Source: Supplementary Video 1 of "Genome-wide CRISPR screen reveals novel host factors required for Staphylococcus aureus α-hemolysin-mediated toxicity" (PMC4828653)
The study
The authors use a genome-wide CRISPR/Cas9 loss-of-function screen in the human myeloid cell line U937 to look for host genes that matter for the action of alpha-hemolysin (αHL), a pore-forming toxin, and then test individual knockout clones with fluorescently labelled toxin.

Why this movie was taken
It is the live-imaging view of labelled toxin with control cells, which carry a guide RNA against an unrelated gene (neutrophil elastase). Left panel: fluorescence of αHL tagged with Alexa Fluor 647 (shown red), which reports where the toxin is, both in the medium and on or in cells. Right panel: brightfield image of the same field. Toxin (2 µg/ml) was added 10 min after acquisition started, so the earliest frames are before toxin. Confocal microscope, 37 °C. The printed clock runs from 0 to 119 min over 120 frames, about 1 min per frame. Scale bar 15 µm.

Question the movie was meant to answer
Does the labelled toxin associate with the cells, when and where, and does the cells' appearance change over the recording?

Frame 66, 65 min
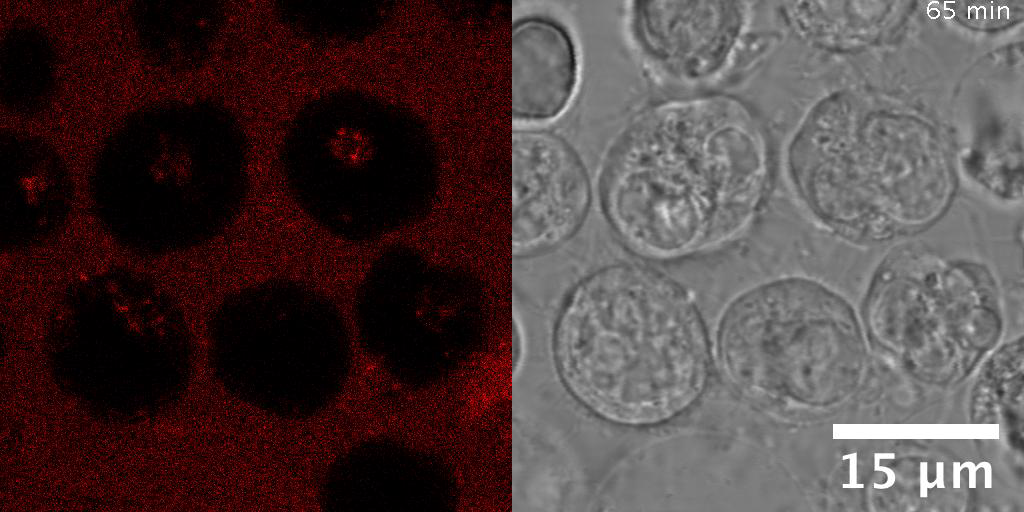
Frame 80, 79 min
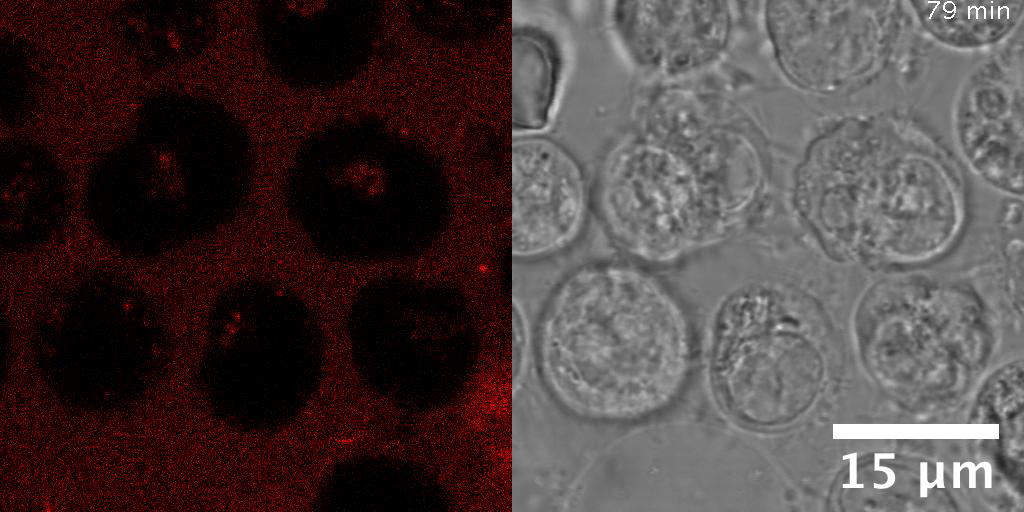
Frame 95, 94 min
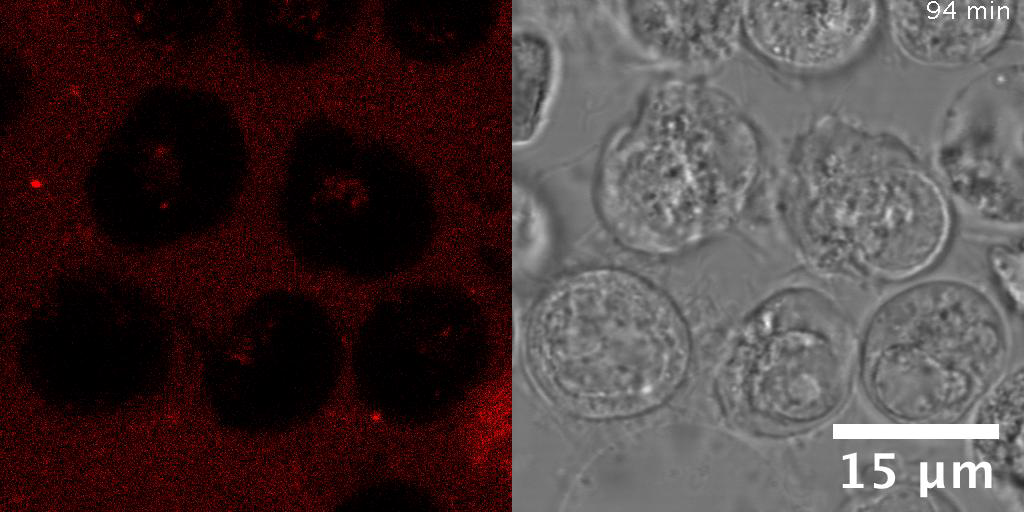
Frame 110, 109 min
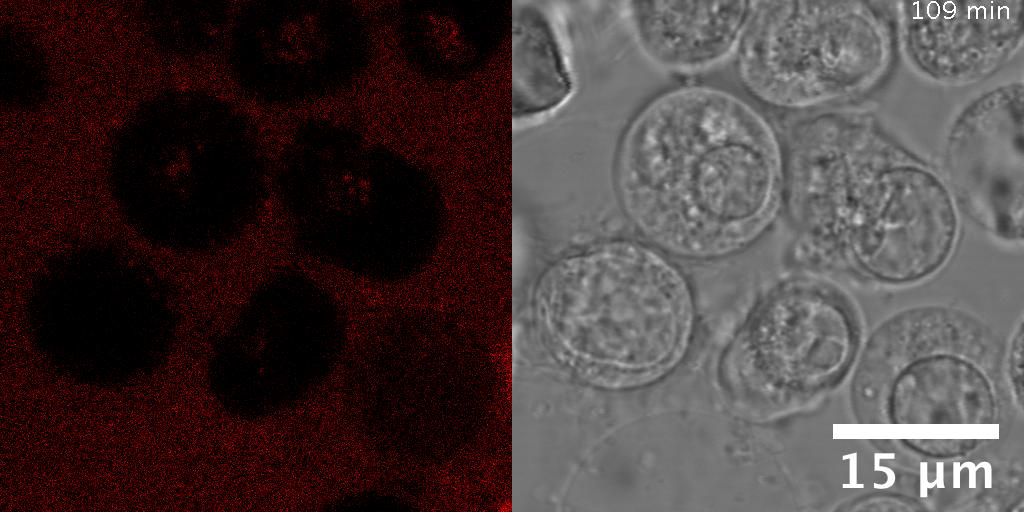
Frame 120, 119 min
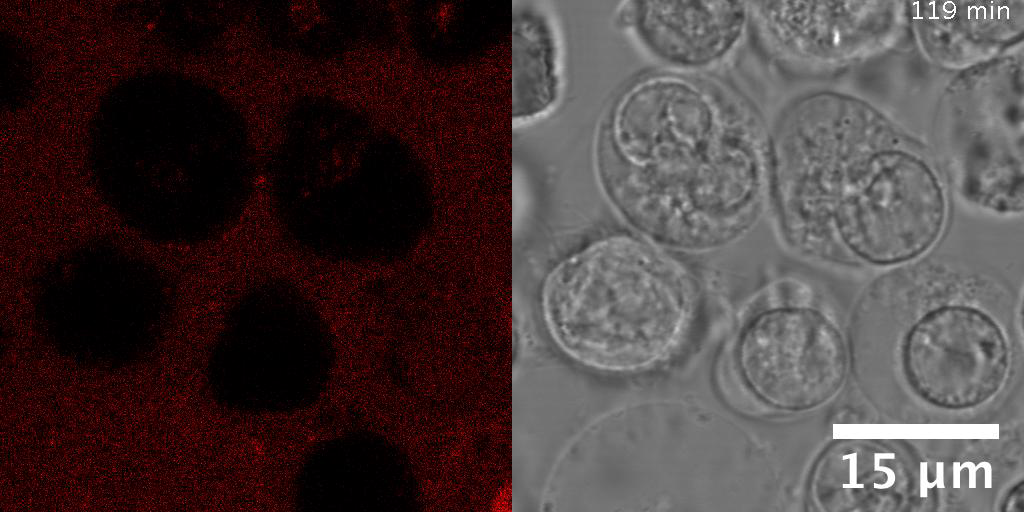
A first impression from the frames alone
An intact cell admits protein-sized toxin over about 20 min, after its nuclear border sharpens. Seen: at 94-95 min the cell excludes αHL and still holds puncta. By 98-99 min a round nucleus is sharply outlined, the puncta are faint and a weak even haze begins. αHL then rises to about half the medium level by 109 min and is almost indistinguishable from it by 116-119 min. The cytoplasm clears, but the outline persists without bursting. Known: the αHL channel is too narrow for folded αHL. Inference: a second, larger permeability opens gradually or stays small, as in gasdermin-type or secondary necrosis, with the nuclear change as a pre-leak sign. The labelled toxin itself acts as a protein-size leak reporter here. This is one cell, with no toxin-free control shown.

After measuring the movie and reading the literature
Toxin slowly floods a dying, unburst cell
After shutting out a fluorescent bacterial toxin for about 90 minutes, one immune cell let it in gradually over roughly 20 minutes without visibly bursting, while the only other cell seen filling in the same movie did so mostly within about 3 minutes.

What cannot be tested comes first. There is one movie, one focal plane, no death dye and no toxin-free or knockout control, so cause and mechanism stay open.

The observation holds. The right-hand cell excludes labelled alpha-hemolysin until about 98-100 min, then fills evenly. Its inside-to-medium ratio rises from about 0.12 to 0.47 at 109 min and 0.89 at 118 min, and over its nucleus from 0.05 to 0.99. Five to seven dark regions in the same frames keep a median below 0.1, though they were picked for being dark. The rise is sigmoidal (midpoint 109.6 min, 10-90% in about 13 min), and a growing leak fits better than a constant one. Cytoplasm leads nucleus by about 2 min, a value that depends on baseline correction. Cytoplasm and outer border fade in brightfield, yet the outline can be followed to the end.

Could the cell merely have left the focal plane? At frame 36 the same cell does: its ratio jumps to 0.60 for one frame with a plainly defocused image, then drops to about 0.23. The late rise lasts twenty frames with the nucleus in focus.

Only one other cell was caught filling. In the lower-left corner, the ratio goes from 0.04 to about 0.9 between 46 and 56 min, most of it within about 3 min, leaving a clear shell with an outlined nucleus. It is cut by the frame and its speed is approximate. Filling therefore occurs in 2 cells, but slow filling in 1 of 2.

The interpretation is partly right. Entry of protein implies holes wider than the toxin channel; that they enlarge or multiply is inferred from one cell. Free dye is an unlikely main signal (desalting) but was not ruled out. Nothing separates gasdermin, NINJ1, osmotic damage or secondary necrosis. The proposed nuclear warning sign is not specific: the rim does appear a few minutes before the leak in the target, but a lower-middle cell shows similar contrast over 44 min without filling, and in the lower-left cell the clear outline follows the first haze.

The paper reports binding and uptake only; Figures 3 and 4 and S8 stop at 30 min, and membrane failure is a flow-cytometry endpoint. Protein release from unburst corpses with sigmoidal timing, nuclear rounding at loss of integrity and delayed permeability after alpha-toxin are known. What is left as new is a single-cell curve of the toxin entering its victim: a new case of a known kind, resting on one complete record.

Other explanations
1. Cell left the confocal section: about 0.05. The same cell does this at frame 36: 0.60 for one frame, obviously defocused, then 0.23 and 0.25 (spots included), not back to its pre-excursion 0.06 in my box. The late rise lasts 20 frames with the nucleus in focus. No z-stack can settle it.

2. Free dye or a small fragment enters, not toxin: about 0.1 as main explanation. Excess dye was removed by desalting. The labelling gel (S6) was read as legend text only, so residual dye was not assessed. It may contribute to early haze; it would not by itself bring the ratio near 1.

3. Release from bright spots: they vanish as haze starts, so a small early contribution is possible; as main source <0.05.

4. Fixed leak, no growth: about 0.4. The constant-rate fit is worse, but in one cell with imperfect regions.

5. Sudden rupture: unlikely for the right-hand cell (0.1), but the lower-left cell, 1 of 2, is close to it.

6. Glow from the bright granular neighbour: unlikely, as it was equally close while the cell was still dark (frames 85-97) and filling reaches the far side.

7. Death unrelated to toxin, or light damage: not excluded; no toxin-free movie.

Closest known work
Nearest: PMC10611922 (passages opened): pyroptotic corpses release soluble proteins of all sizes with a sigmoidal time course and keep organelles and outline. Same: unburst shell permeable to protein, nucleus retained. Differs: outward release, population gels, RAW cells, gasdermin-dependent.

PMC6294780 (passages opened): single pyroptotic macrophages; nuclear rounding as integrity is lost, lysosome decay 6-9 min earlier, dye entry ordered by size. Differs: defined inflammasome triggers, small dyes, sudden rupture.

PMC3344897 (passages opened): alpha-toxin gives delayed permeability to propidium iodide in human monocytes and lymphocytes by flow cytometry. Same toxin; no single-cell curve.

PMC10657445 (passages opened): swelling-activated NINJ1 in late permeabilisation; not this toxin.

PMC12794805 (passages opened): alpha-hemolysin on HL-60 and red cells with rupture and live video; no filling curve in the passages read.

PMC4848622 (search opening only): the toxin activates NLRP3 through ADAM10 in human monocytes.

Left as new: a single-cell time course of the toxin's own soluble pool entering its victim, slow in 1 of 2 cells.

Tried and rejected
Against or weakening my reading:
- Slow filling in only 1 of 2 cells; growth of the leak tested in 1.
- Whole-cell ratio falls from 0.89 to 0.86 in the last frame; cytoplasm stays at 0.85-0.88 rather than 1.
- The first cytoplasm patch caught cell edge and medium (0.52 at 104 min) and was replaced by a nucleus-excluding median, which keeps a baseline of about 0.14 from spots.
- Outline circle fits failed in several frames, so no swelling is claimed; the frame 99 nuclear fit is also off (radius 52 between 38 and 40).
- Nuclear-area leak rates rise strongly (0.01 to over 0.2 per min) but mix membrane leak with nuclear lag and are unstable late; not used as a fold change.
- A model with the nucleus fed by cytoplasm gave a rate of 0.45 per min, supporting a lag, but rests on the same imperfect cytoplasm region.
- Focus excursions raise the ratio: 0.60 at frame 36 in this cell, 0.13 at frame 86 in the lower-left neighbour.
- 'Other cells' were selected for being dark.
- Lower-left cell: cut by the frame, fixed box, cell drifting; its cytoplasm-side box already reads 0.08-0.33 before filling because of the edge.
- Mottled top-right cell: 0.68 to 1.00 in a fixed box; entered already filled. Granular cell and bottom ghost give no kinetics.
Pore number not estimated.

